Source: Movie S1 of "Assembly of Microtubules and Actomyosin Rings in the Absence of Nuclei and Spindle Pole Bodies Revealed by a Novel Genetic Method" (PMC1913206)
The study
The authors use the temperature-sensitive Schizosaccharomyces pombe mutant cdc16-116, in which cytokinesis signalling stays on. Cells are held in S phase with hydroxyurea (6 h at 24°C), then shifted to 36°C with the drug still present. They can then build a septum although they hold only one nucleus, giving two attached compartments, one with the nucleus and one without. The authors use this to study the cytoskeleton in compartments without a nucleus.

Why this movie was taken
To follow a myosin-related protein in living cells treated this way. The cells express two GFP fusions, shown together in one greyscale channel: Uch2p-GFP marks the nuclear envelope, and Rlc1p-GFP, related to type II myosin regulatory light chains, marks the actomyosin ring. Single panel. The methods for Rlc1p-GFP imaging give confocal 3D time-lapse, 0.6 µm steps, 2.5 min intervals; it is not stated separately that this file plays at that interval. No clock or scale bar is visible in the two frames seen.

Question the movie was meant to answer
What does the Rlc1p-GFP signal do over time in the compartment with a nucleus and in the one without?

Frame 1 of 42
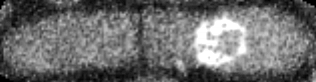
This fission yeast cell has already divided its cytoplasm without dividing its nucleus: a septum, seen as a thin dark plane that excludes the GFP background, separates two compartments, and only one contains the Uch2p-GFP-marked nuclear envelope. The single rounded nucleus fits the hydroxyurea block, which starves DNA synthesis of nucleotides and holds the cell in S phase.

Normally, a ring of actin and type II myosin assembles around the cell middle at mitosis. The septation initiation network (SIN), driven by the GTPase Spg1p, then promotes ring constriction and septum synthesis. Cdc16p and Byr4p form the GAP that restrains Spg1p, and cdc16-116 cells held in S phase with hydroxyurea are known to septate in interphase (PMC2213707).

Rlc1p-GFP shows no band at the septum, so the ring that presumably guided it has probably already constricted and disassembled. Between septum and nucleus, however, the nucleated compartment already gathers Rlc1p at the cortex: a spot at one edge is the strongest part of a faint, uneven band across the cell, probably a ring at an early stage. The rest of the signal is diffuse and grainy, probably mostly soluble Rlc1p plus background.

The anucleate compartment has no such band. The test is whether it can organise Rlc1p too, and whether a ring there could close without a nucleus.

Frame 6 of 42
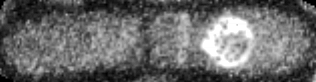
The nucleated compartment is completing its new actomyosin ring. Rlc1p-GFP now forms a faint but continuous band across nearly the full cell width between the septum and the nucleus, where one cortical spot dominated at the start. By frame 3 signal marks both opposite edges, and a clearer line joins them by frames 5 to 6, as expected of a cortical ring seen from the side.

The ring still spans almost the whole cell, so any constriction has barely begun. The nucleus stays single, with no mitotic elongation, consistent with persistent SIN signalling driving ring assembly outside mitosis. The ring forms beside the nucleus; in other S. pombe work the nucleus exports the anillin Mid1p to the adjacent cortex and so promotes ring assembly there (PMC4425460), and it may do so here.

The compartment without a nucleus shows no comparable band, only a faint patch near its far tip that is too weak to interpret. This does not yet show that it cannot build one.

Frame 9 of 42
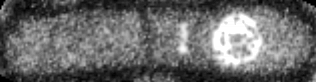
The new ring in the nucleated compartment is now constricting. Its Rlc1p-GFP band spanned nearly the full cell width at frame 6, but its two edges move inward through frames 7 and 8, and by frame 9 it spans only about two thirds of its earlier width. The band also becomes brighter and more compact, probably because much of the myosin is retained and packed into a shorter circumference.

Constriction implies a functional ring: in fission yeast, actomyosin tension and septum growth behind the ring work together to close it inward against turgor. A new septum is probably following, although no dark plane is resolved there yet.

The nucleus remains single and round, entirely on one side of the ring, so completing this division would cut off another piece of cytoplasm without a nucleus. The original anucleate compartment still forms no ring, and its far-tip patch did not persist, so it was probably noise or a transient cluster.

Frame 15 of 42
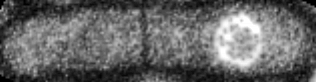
The new ring in the nucleated compartment finishes closing and then disassembles. The Rlc1p-GFP band shortens further at frame 10, shrinks to a compact spot near the cell axis at frame 11, dims to a faint patch at frames 12 and 13, and is no longer a distinct structure by frame 15. This inward order fits constriction to a point followed by release of myosin into the cytoplasm, rather than a ring breaking up at full width. The total band signal, roughly steady until frame 9, drops to about half at frame 10, so myosin probably stays while the ring shortens and leaves in the last stages of closure.

No dark plane like the first septum is resolved at that site. A new septum may be too thin to see, or the ring may have closed without a complete one; this signal cannot decide.

The nucleus stays single, so the cycle ran without visible nuclear division. It has also moved away from the first septum, mostly while the ring was constricting. The anucleate compartment still shows no ring. Whether either side can start another is now the question.

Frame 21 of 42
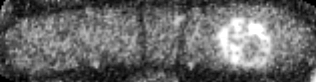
The division in the nucleated compartment leaves a second septum, and both sides of the cell now begin to gather myosin again. A plane excluding the GFP background appears where the ring closed, from one side of the cell at about frame 16 and across most of the width by frames 19 to 21. A small Rlc1p spot at its inner end in frames 16 and 17 is probably the last remnant of the closed ring. The ring's closure was thus accompanied by wall synthesis, and the cell now appears to have three compartments, two without a nucleus.

The original anucleate compartment is probably building a ring. From frame 17 Rlc1p-GFP marks two opposite points on its cortex in every frame, at the same position along the cell, and a faint line between them emerges when neighbouring frames are averaged. Myosin can therefore be concentrated there although no nucleus is present.

The nucleated compartment starts again at almost the same time: Rlc1p collects at one edge beside the new septum from frame 18 and at the opposite edge by frames 20 to 21. Separate spots on the small middle compartment's side may be residual myosin.

The nucleus stays single, with no sign of mitosis.

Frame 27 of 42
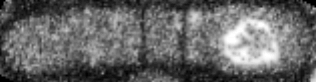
The nucleated compartment has built another ring, right beside the second septum, and it is starting to close. Rlc1p-GFP on the nuclear side of that septum marks both cell edges by frames 22 to 24, and a faint line joins them by frames 24 to 27. From about frame 25 one edge moves inward, so the band shortens slightly by frame 27. In other work, persistent SIN signalling also gives multiple rings and septa, with some rings close to the previous division site (PMC2213707), which fits one here.

The original anucleate compartment holds a ring at full width. The same two opposite cortical points stay marked throughout, joined by a weak line in averaged frames, but neither edge moves inward. Its assembly began at about the same time as the nucleated side's new ring, so the difference now emerging is in constriction, not in recruiting myosin.

The second septum becomes a darker, more continuous plane by frames 26 to 27, as expected if wall material is still being added, and the compartments do not separate. The nucleus moves a little further from the septum but stays single, without mitotic elongation.

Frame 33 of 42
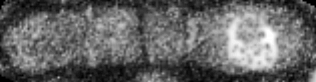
The nucleated compartment is constricting its second ring of the movie beside the septum it has just made. Rlc1p-GFP there marks two separated points at frames 28 to 30, both now inside the cell edges, and by frames 32 and 33 it is a short, brighter line covering roughly half of the earlier width. The edges move in from both sides, as in the first ring, so the short line is a closing ring rather than a partial one still gathering. It closes more slowly than the first, which reached half width within about four frames of starting; this one has needed about eight. Persistent SIN signalling would favour such a repeat, since the nucleus stays single without elongation.

The original anucleate compartment keeps its ring without constricting it. Rlc1p-GFP marks the same two cortical points at every frame from 28 to 33, one extending briefly inward at frame 29, and their separation does not shrink. Myosin is therefore held there stably, while some requirement for closing, perhaps actin organisation, SIN activity or septum synthesis, is probably missing.

The second septum looks less distinct than at frame 27; noise, focus or the adjacent myosin may obscure it.

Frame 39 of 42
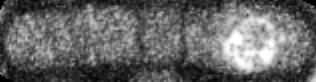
The nucleated compartment closes its second ring and then loses it. The Rlc1p-GFP line beside the second septum keeps shortening through frames 34 to 36, from both ends, reaches a small spot by frames 37 to 38 and is barely detectable by frame 39. Closure to a point followed by dispersal repeats the first ring's sequence, at about half its speed. Behind the closing band, the zone excluding GFP beside the septum widens at the cell edges, so new wall is probably being laid next to the existing septum, although rounding of the compartment's end could look similar.

In the original anucleate compartment, Rlc1p-GFP still marks the same two opposite cortical points at every frame, with a weak line between them in averaged frames, and neither point has moved inward. A ring formed at about the same time has therefore closed on the nucleated side and not here. SIN components assemble at the spindle pole body (PMC2213707), which stays with the nucleus, so this compartment may lack the signal for constriction; the movie does not report SIN activity.

The second septum is a clear plane again at frames 37 to 39. The nucleus stays single, with only shifting Uch2p-GFP patches.

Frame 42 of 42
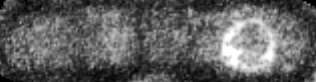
The cell ends the movie with one nucleus and at least three attached compartments, having closed two rings on the nucleated side and none on the other. In the original anucleate compartment, Rlc1p-GFP still marks both cortical points at frames 40 to 42, more weakly than before, and no line between them can be made out. They remain at full cell width. The ring may be starting to disperse, or focus and noise may dim it; either way it has gone more than an hour, at 2.5 min per frame, without constricting. Diffuse signal near the first septum is no substitute for a ring.

Beside the second septum, the closed ring has left no band. A short Rlc1p-GFP streak appears on the septum's anucleate side at frames 40 and 41, and a cortical spot lies at one septum edge at frames 41 and 42. These may be residual myosin or early assembly, but they are too brief to call a ring.

Uch2p-GFP forms a more even, closed outline at frame 42: the envelope stays round, with no mitotic elongation. In this cell, myosin was organised on both sides, but only the nucleated compartment constricted its rings.

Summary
Persistent SIN signalling in this cdc16-116 cell drives cytokinesis while hydroxyurea holds the single nucleus in S phase. The cell begins with one septum, a compartment with a nucleus and one without. The nucleated compartment already carries a faint Rlc1p-GFP band between septum and nucleus at frame 1. This ring is full width by frames 3 to 5, constricting by frame 9, a spot at frame 11, and gone as a distinct structure by frame 15. A second septum appears there from about frame 16, leaving a small new anucleate compartment. If the stated 2.5 min interval applies, frames 9, 11, 15 and 16 fall at about 20, 25, 35 and 37 min.

The nucleated compartment then runs a second ring cycle beside that septum: Rlc1p marks both edges by frames 20 to 24, constricts from about frame 25 (60 min), is at half width around frame 32, a spot by frames 37 to 38 and nearly gone by frame 39 (95 min). In the original anucleate compartment, a ring appears from about frame 17 (40 min) and stays at full width to the end, weaker in frames 40 to 42. The nucleus stays single through frame 42 (about 102 min).

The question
The movie answers it for this cell. In the nucleated compartment, Rlc1p-GFP forms a ring, constricts and disappears twice (frames 1 to 15, and about 18 to 39). A septum clearly follows the first; after the second, the dark zone beside that septum widens, which suggests more wall.

In the original anucleate compartment, two opposite cortical points are marked from frame 17 onward, joined by a faint line in averaged frames until about frame 39. Their separation does not shrink and no septum forms, so this compartment organises a ring but does not constrict it. A companion movie of another cell shows the same outcome. Whether the ring is complete all round is not resolved, and a later closure could lie beyond the end.

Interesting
First, both compartments start a ring at about the same time (frames 17 to 21), though a septum lies between them, yet only one closes. SIN components sit on the spindle pole body (PMC2213707), which stays with the nucleus, so the anucleate side may lack the signal for constriction or septum synthesis. The difference is clear, the cause a guess; imaging Sid2p or a septum synthase with Rlc1p in both compartments would test it.

Second, the nucleus moves away from the first septum during ring constriction and ends near the middle of its shortened compartment, as it had begun near the middle of the longer one. Microtubules pushing on the nucleus could recentre it, although a microtubule-independent nuclear movement is also known (PMC8015250). I am fairly sure of the shift, less of the cause; microtubule depolymerisation would test it. The next ring nevertheless forms beside the new septum, well away from the nucleus, and closes at about half the first ring's speed. The cortex may keep a positional mark, perhaps Mid1p; imaging Mid1p with Rlc1p would help.

Third, the anucleate ring lies about two thirds of the way from the cell tip to the septum. Pom1p is thought to inhibit septum assembly at tips (PMC4425460) and could keep myosin away from the tip without a nucleus. My confidence is low to moderate; measure ring positions across many cells with and without Pom1p.

